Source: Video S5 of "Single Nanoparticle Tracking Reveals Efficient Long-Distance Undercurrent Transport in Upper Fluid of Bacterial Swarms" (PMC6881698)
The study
The authors spray gold nanorods (40 × 84 nm, PEG-coated to be electrically neutral so they do not stick to cells) onto the thin fluid layer of Bacillus subtilis swarming on wet agar, and track single nanorods to learn how the swarm fluid moves.

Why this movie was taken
It is a control. Wild-type B. subtilis 3610 was exposed to UV light for a long time to kill the bacteria, and nanorods in the fluid layer were then filmed, for comparison with untreated swarms. Single panel, colour camera, inverted darkfield microscope with a 20X long working distance objective and oblique illumination. Nanorods appear as red spots (plasmonic scattering, maximum 650 nm); bacteria are the darker elongated rods. No fluorescent marker is used. Scale bar 5 µm. No clock is printed and the frame interval of this movie is not stated (tracking elsewhere in the paper used about 0.016 s per frame); many frames in the file are duplicates.

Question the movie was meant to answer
How do the nanorod and the bacteria behave after UV treatment, and how far and in what manner does the nanorod move?

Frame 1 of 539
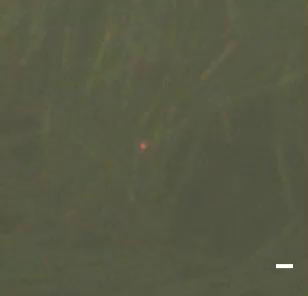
The system is a *Bacillus subtilis* swarm: a dense raft of rod-shaped cells in a film of fluid, normally only micrometres thick, on wet agar. In a living swarm, the cells build extra flagella and draw water from the agar, helped by the surfactant surfactin. Proton-driven motors turn the flagella into bundles that push the cells along, and neighbouring cells align and move as rafts and whirls, stirring the fluid between them. Here prolonged UV exposure was meant to stop that engine. UV damages DNA, but in other swarms intense light also paralyses cells, perhaps by damaging the motor itself (PMC6299137); DNA damage alone need not stop rotation at once.

The PEG-coated nanorod reports on what remains. Without swimmers, it should show only thermal jitter, any passive drift of the film, or trapping between cells.

In this frame, one nanorod scatters as a compact bright spot among faint, elongated cells, beside a cell-free area tens of micrometres across. Many neighbours still lie roughly parallel, so local alignment like that of a swarm persists. Several rods or chains exceed 10 µm, longer than the 7 µm typical of swarmers of this strain (PMC11623706). A single frame cannot show whether the cells are dead or immobile, or whether the nanorod is free; those depend on the coming displacements.

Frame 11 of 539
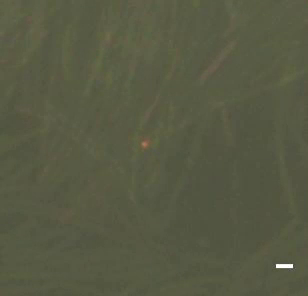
The cells no longer act as swimmers over this short interval. The rods that can be followed, including the long oblique one and the parallel group nearby, keep their positions and angles, with no raft gliding or turning. Some outlines become clearer, but that comes from video encoding and is not cells arriving. This fits loss of flagellar drive after UV, although still bodies alone do not prove death, since tightly packed live cells can also stall.

The nanorod does move, so the fluid around it is not rigid. It shifts about half a micrometre one way, hesitates, then turns back past its start, ending a little under 1 µm away. A reversal while its neighbours stay put looks more like thermal diffusion than carriage by a stream, and it argues against firm sticking to a cell. The nanorod is probably buffeted by water molecules in the gaps between cells. With so few steps and an unknown frame interval, slow drift or partial caging remains possible.

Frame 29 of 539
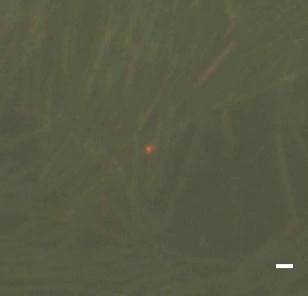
The nanorod keeps wandering through fluid between cells that stay put. It ends about 2 µm from where this interval began. It first moves about 0.8 µm, goes back by about half a micrometre, returns, and then covers about 1 µm over the last few frames. The two larger moves both lead roughly off the end of the nearest oblique cell, so this stretch alone cannot exclude a weak drift. But a steady current should not let the particle turn back in between, and a random walk this short often shows such runs by chance. In water, a particle this small would diffuse about 0.6 µm in 0.016 s. Here its steps from one frame to the next are about 0.3 µm, so thermal motion is ample to explain them if this movie's interval is similar.

The long oblique cell and its parallel neighbours keep their positions and angles, with no sign of flagellar propulsion. Travelling this far past still cells also weakens the idea of tight caging: the gaps probably remain connected and fluid-filled.

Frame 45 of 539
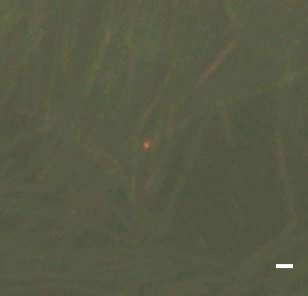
The nanorod has turned round, which weakens the weak-drift reading left open last time. It now works back toward the end of the nearest oblique cell, about 1.5 µm in all. It also wanders sideways, first a little to one side, then reversing and ending on the other side of its starting line. Its steps vary from almost none to about 0.6 µm. A steady film current would not reverse like this without pushing from swimmers, so buffeting by water molecules remains the simplest explanation, although a slow drift could still hide beneath the jitter.

The cells again give no push: the oblique cell and the parallel group keep their places and angles even as the nanorod approaches. Their outlines fade and sharpen only through video encoding. The reversal takes place in the space beside the cell rather than along its surface, so the neutral PEG-coated particle is probably still free in the fluid.

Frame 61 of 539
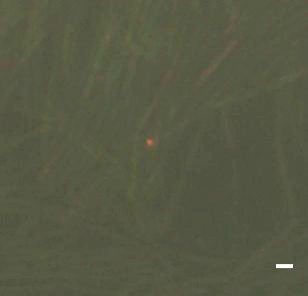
The nanorod keeps wandering by what looks like diffusion, and it is still free in the fluid film. It first continues back toward the end of the nearest oblique cell, with steps of about 0.2 to 0.7 µm. It then sidesteps by about 0.7 µm, loses a little of that advance and almost stops. Its net displacement, about 1.3 µm, is close to the roughly 1.1 µm expected if steps of these sizes pointed in random directions. Continuing the previous heading leaves a weak drift possible, but the uneven pace and the sidestep give it little support.

The nanorod also stays a compact spot of similar brightness, so it has not left the focal depth, probably because the film is thin.

The oblique cell and the parallel group again hold their positions and angles. The nanorod changes course without a neighbouring cell moving, so visible swimming is not needed to explain its path. Whether the cells are dead or only stalled remains unresolved.

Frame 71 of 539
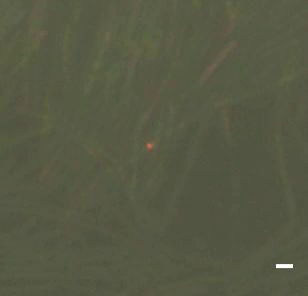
The nanorod has turned round again, and diffusion through fluid that the cells are not stirring still explains its path best. It moves away from the end of the nearest oblique cell by about 0.5 µm while sliding about 0.8 µm sideways. It then comes part of the way back sideways with shorter steps, and finally moves about 0.7 µm further from that cell. Its net shift of roughly 1.2 µm is a little above the 1 µm or so that steps of this size would give in random directions, so chance is enough.

Repeated reversals along the same stretch of film further weaken the idea of steady drift. The shorter steps last only a few frames and the nanorod never quite stops, so they need no attachment to a cell surface.

The neighbouring cells keep their places and angles, so no visible swimmer delivers the last move. They remain immobile, as expected if UV has disabled flagellar propulsion, though immobility alone does not prove death.

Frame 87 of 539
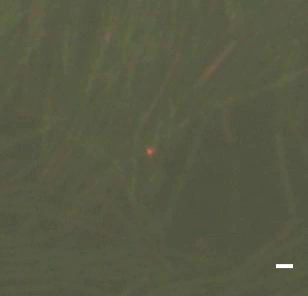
The nanorod makes a fairly straight run through still fluid, so this stretch looks less like a textbook random walk than the last. It moves about 1.5 µm further from the end of the nearest oblique cell, then slows to small shifts to and fro, with sideways wandering of about 0.6 µm. Steps of these sizes in random directions would give about 1 µm net, and would reach 1.6 µm about once in ten tries. Diffusion remains reasonable, but a slow, unsteady film drift could contribute.

Another possibility is guidance. The nearby cells lie roughly along this path, so the gap between them may hinder sideways diffusion more than lengthwise diffusion. That would also fit the earlier back-and-forth runs along the same stretch, although this short track cannot prove it.

The oblique cell and its aligned neighbours hold their positions and angles, so no visible swimming drives the run.

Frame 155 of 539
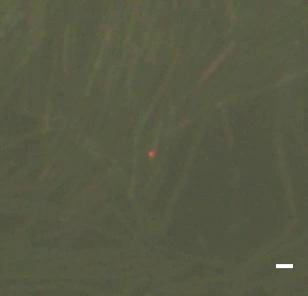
The nanorod now stays within a patch of fluid about 1 µm wide and 1.4 µm long between the cells, but it does not stop. It goes to and fro along the line of the neighbouring cells, at one point by over 1 µm within about ten frames, and ends less than 1 µm from its start, over an interval about four times longer than the one in which it last covered 1.6 µm.

At the earlier pace it should have diffused between 2 and 3 µm. Its mobility has fallen to about half, and most of the loss is sideways: its mean-square steps across the cells are now under half of those along them. That fits the cell walls flanking the gap, which would hinder crosswise motion first, and it supports the guidance I guessed at. Lingering like this could still be partly chance for a single particle. It moves at almost every frame, so it is not stuck, and the lingering argues against a steady film drift.

The oblique cell and its aligned neighbours hold their places and angles, with no visible swimming to push the nanorod onward.

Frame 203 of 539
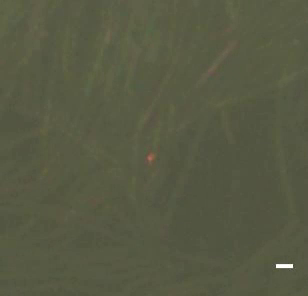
The nanorod is still hindered, but it now leaves the patch where it lingered, which suggests slow passage rather than a closed cage. It moves about 0.4 µm further from the end of the nearest oblique cell, wanders sideways by up to 0.4 µm either way with small returns for most of the interval, and then advances about 0.7 µm over the last few frames. Its net shift is about 1.2 µm, so the final one-way run does not require drift.

At its early pace it should have covered 2 µm or more. It still moves at about half that mobility, and still more easily along the neighbouring cells than across them. Drag close to the flanking cell walls is therefore the likeliest hindrance; a viscous polymer spread evenly in the fluid should slow both directions alike. A weak film drift remains possible over the last stretch.

The surrounding cells keep their positions and angles, with no visible swimming to carry the nanorod. It continues to move relative to them, arguing against firm attachment.

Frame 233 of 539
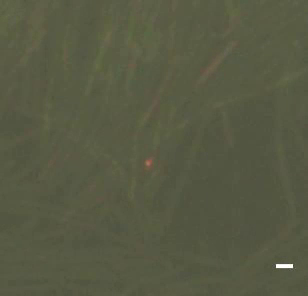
The nanorod is leaving the patch where it was slowed, so the hindrance there was not a closed cage. It wanders by only about 0.2 µm for the first third of the interval, then moves about 1.5 µm further from the end of the nearest oblique cell in a run of many small steps without a clear stop. Its net shift is roughly 1.6 µm, against about 1.2 µm expected at its recent mobility. The frame-to-frame steps are no larger than before; they happen to point the same way. The run follows the line of the flanking cells, with only about 0.5 µm of sideways movement, as expected if those cells still guide the particle.

The nanorod has moved further from that cell end in every interval since it last turned round. Diffusion along a gap can produce such a run, but it makes a slow passive drift of the film, perhaps driven by evaporation or exchange with the agar, more plausible than I judged earlier. The surrounding cells keep their places and angles, so any drift does not visibly carry them, and no visible swimming drives it.

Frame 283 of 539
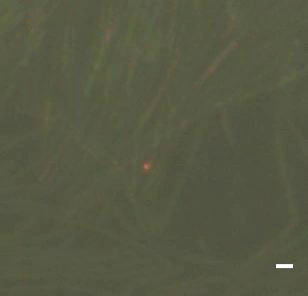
The nanorod keeps wandering around its new position, and its moves look more like thermal buffeting than carriage by a current. It first reverses by about 0.7 µm toward the end of the nearest oblique cell, then loses that gain by degrees. Through the middle of the interval it goes to and fro by up to about 0.7 µm, and it ends with a run of roughly 1.1 µm away again. Its net shift, about 1.25 µm, is below the 1.8 µm or so expected for free diffusion at its average pace.

The reversals weaken the steady film drift I had found more plausible, although the net shift is again away from that cell and slow drift could persist beneath the jitter. The nanorod steps faster than in the stretch before, so it is lively rather than held, and nothing here suggests attachment.

The surrounding cells keep their places and angles, so no visible swimming drives these turns.

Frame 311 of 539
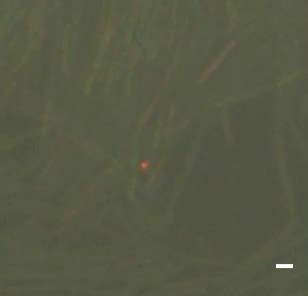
The nanorod ends close to where it began, but it is still moving at its usual pace, with thermal buffeting the likeliest cause. It shifts sideways by about 0.5 µm and back, including one jump of about 0.7 µm between two frames, then jitters by 0.2 to 0.4 µm in changing directions. It finishes with a move of about 0.6 µm. Its net shift is only about 0.8 µm, against the 1.3 µm or so expected for free diffusion; a shortfall like this happens by chance in about three tries out of ten.

The shift is partly sideways and slightly back toward the end of the nearest oblique cell. It breaks the series of net moves away from that cell, further weakening a steady film drift. Since the steps themselves are not smaller than before, neither extra drag nor attachment is needed to explain the short net shift.

The surrounding cells keep their places and angles, so the fluid still receives no visible stirring from swimmers.

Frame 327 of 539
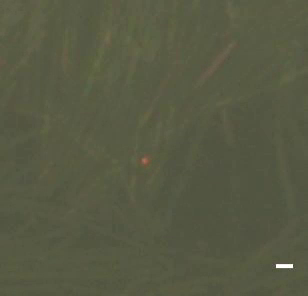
The nanorod turns back through the film, as expected for thermal wandering in unstirred fluid. It moves about 0.5 µm toward the end of the nearest oblique cell, gives that back in small shifts, then advances about 1.1 µm over a few frames. Its net shift of roughly 1.1 µm matches what random steps of this size would give. Its pace is above that of the slowed stretch in the middle of its path but still below its early pace, so the slowing was local and partial, not a lasting stiffening of the fluid or attachment to a cell.

This clear return further weakens a steady film drift. Sideways wandering stays within about half a micrometre, which fits my earlier guess that aligned cells guide diffusion lengthwise: since leaving its first stretch, the nanorod's mean-square steps along the flanking cells have been about twice those across them.

The oblique cell and its neighbours hold their places and angles, so no visible swimming powers the return.

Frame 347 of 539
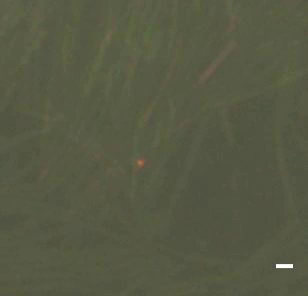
The nanorod goes on wandering in unstirred fluid, but now across its earlier line of travel. It hardly moves at first, shifts about 0.4 µm to one side, drifts back almost to its start, then moves over 1 µm toward the opposite side. Its net shift, about 1.4 µm, is slightly more than the 1.1 µm or so that such steps would give in random directions. The gap that made sideways movement harder is therefore open enough to cross. Guidance by the aligned cells is partial, a slowing of crosswise steps and not a wall.

The move brings the nanorod toward a line of end-to-end cells on the far side of the gap. It carries the particle only slightly away from the end of the nearest oblique cell, and the return toward that end does not continue, so there is again no consistent drift.

The oblique cell and its neighbours keep their places and angles, so the sideways run coincides with no visible swimming, leaving thermal buffeting the simplest cause.

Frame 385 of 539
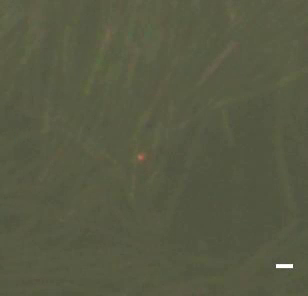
The nanorod again wanders back toward the end of the nearest oblique cell, in fluid that the cells are not visibly stirring. It barely moves at first, advances about 0.8 µm, and gives back most of that gain. It then regains ground with small reversals and finishes by advancing another 0.8 µm. Its net shift, about 1.6 µm, is close to what steps of this size would give in random directions.

The return that seemed to have lapsed in the last interval has therefore resumed, further weakening a steady film drift away from that cell. The reversal partway through also makes a smooth current in the new direction unlikely. Sideways movement stays within about 0.8 µm, less than the lengthwise travel, which leaves room for partial guidance by the aligned cells.

The oblique cell and its neighbours hold their places and angles through both the advance and the reversal. This fits lost flagellar drive, with thermal buffeting the likeliest cause of the nanorod's motion.

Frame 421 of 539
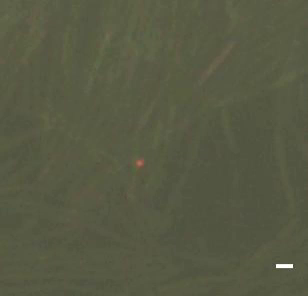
The nanorod turns round again and gives back the ground it gained last time, which is how a thermally buffeted particle behaves in unstirred fluid. It moves about 0.5 µm away from the end of the nearest oblique cell, slips sideways by a similar amount while losing most of that ground, moves away again by about 0.7 µm, returns by about 0.6 µm, and then runs about 1.4 µm away. Its net shift, roughly 1.8 µm, is somewhat more than the 1.5 µm or so expected for such steps in random directions, but within chance.

A slow film drift could add to this run, yet the advance and return largely cancel, so any drift must be weak or changeable. The nanorod steps at least as briskly as in recent intervals, so nothing suggests local drag or attachment here.

The oblique cell and its neighbours hold their places and angles, so no visible flagellar swimming accompanies the reversal. This again fits lost motility after UV, though it does not establish death.

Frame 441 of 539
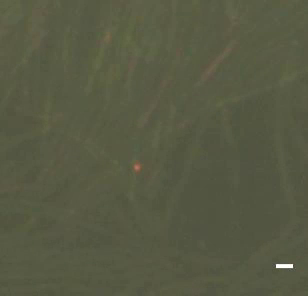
The nanorod again reverses within one short stretch, so thermal buffeting in unstirred fluid remains the best explanation. It first moves about 0.6 µm, obliquely back toward the end of the nearest oblique cell. It then makes shifts of only 0.1 to 0.3 µm, and turns away in two steps of about 0.9 and 0.4 µm. Its net shift, about 1.3 µm, is close to the 1.2 µm expected for such steps in random directions.

Step size alone would not rule out swimmers. In living swarms, cells move at tens of micrometres per second, so flow could shift a particle by a similar amount in 0.016 s, if that interval applies here. Active flow should keep its direction for longer, however, and the cells driving it should move. Here the oblique cell and its neighbours hold their places and angles through both turn and pause.

The net shift is again away from that cell, so weak drift remains possible.

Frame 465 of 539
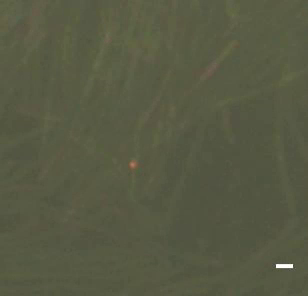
The nanorod wanders across its earlier line of travel and onto a line of end-to-end cells, as thermal buffeting in unstirred fluid allows. It creeps about 0.5 µm sideways in small, partly cancelling shifts, then moves about 1 µm further in the last few frames. Its net shift of roughly 1.4 µm is a little more than the 1.2 µm or so expected if such steps pointed in random directions, so chance is enough to explain it.

The move goes slightly back toward the end of the nearest oblique cell, so the weak drift away from it does not continue. The nanorod ends level with the line of cells, near a dim stretch that may be the joint between two of them. It has either found a gap there or is passing above or below the cells, which this view from one side cannot separate. Either way, the cells that flank its path are no closed barrier.

The oblique cell and its neighbours keep their places and angles, so the faster steps coincide with no visible swimming.

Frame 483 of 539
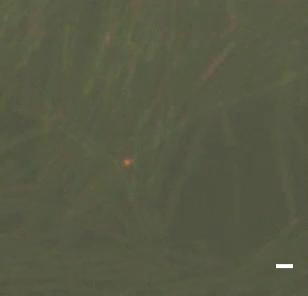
The nanorod crosses to the other side of the line of end-to-end cells, so meeting them was a passing encounter and not capture. It first goes back about 0.6 µm over the line, turns, and is about 0.5 µm beyond its starting point a few frames later. It slows there briefly, then moves over 1 µm clear on the far side. The cells therefore do not wall off the fluid: the nanorod probably slips through the gap at a joint or over the cells in the film. The neutral PEG coat probably helps prevent lasting adhesion.

The net shift of roughly 1.9 µm exceeds the 1.1 µm or so expected at its average pace, which happens by chance about once in twenty tries, so thermal buffeting still suffices. The move is mainly sideways, which gives no support to a drift along the line leading away from the nearest oblique cell.

The oblique cell and its neighbours keep their places and angles, so no visible swimming accompanies the crossing.

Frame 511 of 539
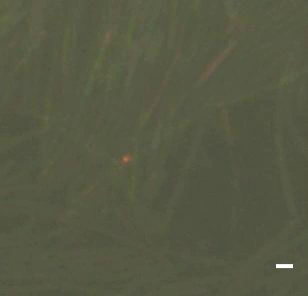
The nanorod slows again but keeps moving, so it remains a thermally jittered particle in a film the cells are not stirring. For about half the interval it shifts by up to 0.4 µm one way and back. It then moves about 0.5 µm toward the end of the nearest oblique cell, pauses briefly, and moves about as far again, partly sideways. Its net shift, about 1 µm, is within what diffusion at this pace would give.

The run that carried it across the line of cells does not continue, so that was not the start of a sustained current. Drag near a cell surface may explain the slower steps, but a spell this quiet is also common by chance.

The oblique cell and its neighbours keep their places and angles, still consistent with lost flagellar drive though not proof of death.

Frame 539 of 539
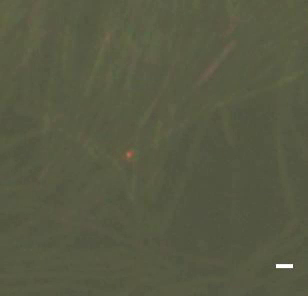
The nanorod ends the movie still moving through fluid that the cells are not visibly stirring. After a small backward shift of about 0.3 µm, it takes one step of roughly 0.7 µm and then several of 0.2 to 0.4 µm, nearly all toward the end of the nearest oblique cell. Its net shift, about 1.6 µm, exceeds the 1.1 µm or so expected if such steps pointed in random directions. This run alone therefore allows a weak film drift, but earlier runs led both toward and away from that cell, so any drift must be changeable, and thermal buffeting explains the whole path best.

The oblique cell and its neighbours hold their places and angles, as they have throughout. Prolonged UV has probably disabled flagellar propulsion, leaving the nanorod to wander by short, frequently reversing moves, sometimes slowed but never lastingly attached. The movie shows lost motility; death itself, and a diffusion coefficient, would need a viability test and a known frame interval.

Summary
A *Bacillus subtilis* swarm normally stirs its thin fluid film with flagella turned by proton-driven motors. After prolonged UV, this swarm keeps its local alignment but shows no visible swimming: the cells hold their places to within a few hundredths of a micrometre, and their angles, from frame 1 to 539. The PEG-coated nanorod still wanders among them. It goes back and forth during frames 1–71, then moves away from the nearest oblique cell until frame 283, at about half its early mobility during frames 87–233. By frame 283 it is about 6 µm from its start. It turns partly back by frame 385 (3.3 µm), moves out again, and crosses a line of end-to-end cells at about frames 441–483. It is farthest, about 7 µm, near frame 485 and ends about 4.6 µm from its start at frame 539. Its mean-square displacement grows in proportion to time over short lags, at about 0.064 µm² per frame, which predicts about 5.9 µm over the whole path. Thermal buffeting therefore explains the motion best, with slow changeable drift still possible. UV probably disabled flagellar drive, through motor or membrane damage as well as DNA damage. Real times are unknown because no clock or frame interval is given.

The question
The movie answers this largely. The bacteria stop visible swimming: the cell pattern of the last frames overlies that of the first. In the paper's movie of an untreated swarm, by contrast, most of the cell pattern is lost within about 20 frames. The nanorod stays mobile, neither carried by a lasting current nor permanently attached. It moves about 0.25 µm per frame and often reverses, as in frames 45, 71, 327 and 421. Its net displacement is about 4.6 µm and its greatest about 7 µm, near frame 485. This resembles Brownian diffusion without active stirring, with no steady drift detectable in one track. One track cannot exclude weak drift, and a diffusion coefficient needs the frame interval. If that were 0.016 s, the nanorod would diffuse at about 1 µm²/s, several times slower than in open water. Immobility does not prove death.

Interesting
1. The cells stay fixed while the nanorod moves micrometres and even passes a line of cells, through a joint or over them. In UV-treated *Serratia* swarms, tracer particles stopped, trapped among passive cells (PMC6299137); a nanorod under 0.1 µm is probably small enough to escape this. Crowding, matrix or contact with the agar may hold the cells. Immobility is clear; its cause is uncertain. Adding fluid, or imaging paralysed but living *motA* mutants, would separate jamming from death and from motor loss. Tracers of several sizes would show how wide the gaps are.

2. During frames 87–327 the nanorod's mean-square steps along the flanking cells are about twice those across them; before and after, no clear preference is seen. Cell walls bounding a narrow gap would do this, whereas evenly spread polymer or repeated frames would not. Confidence is moderate, because this is one particle. Many tracks mapped onto the cell outlines would test it.

3. Several rods here span about 15–25 µm, where live cells in the paper's other movies are about 6–10 µm at the same scale. They could be unseparated chains, end-to-end neighbours or filaments whose division was blocked by the SOS inhibitor YneA, which lengthens *B. subtilis* cells after DNA damage (PMC6051672). I cannot distinguish these, and the length may predate treatment. Membrane and DNA staining before and after UV, including *yneA* mutants, would help.

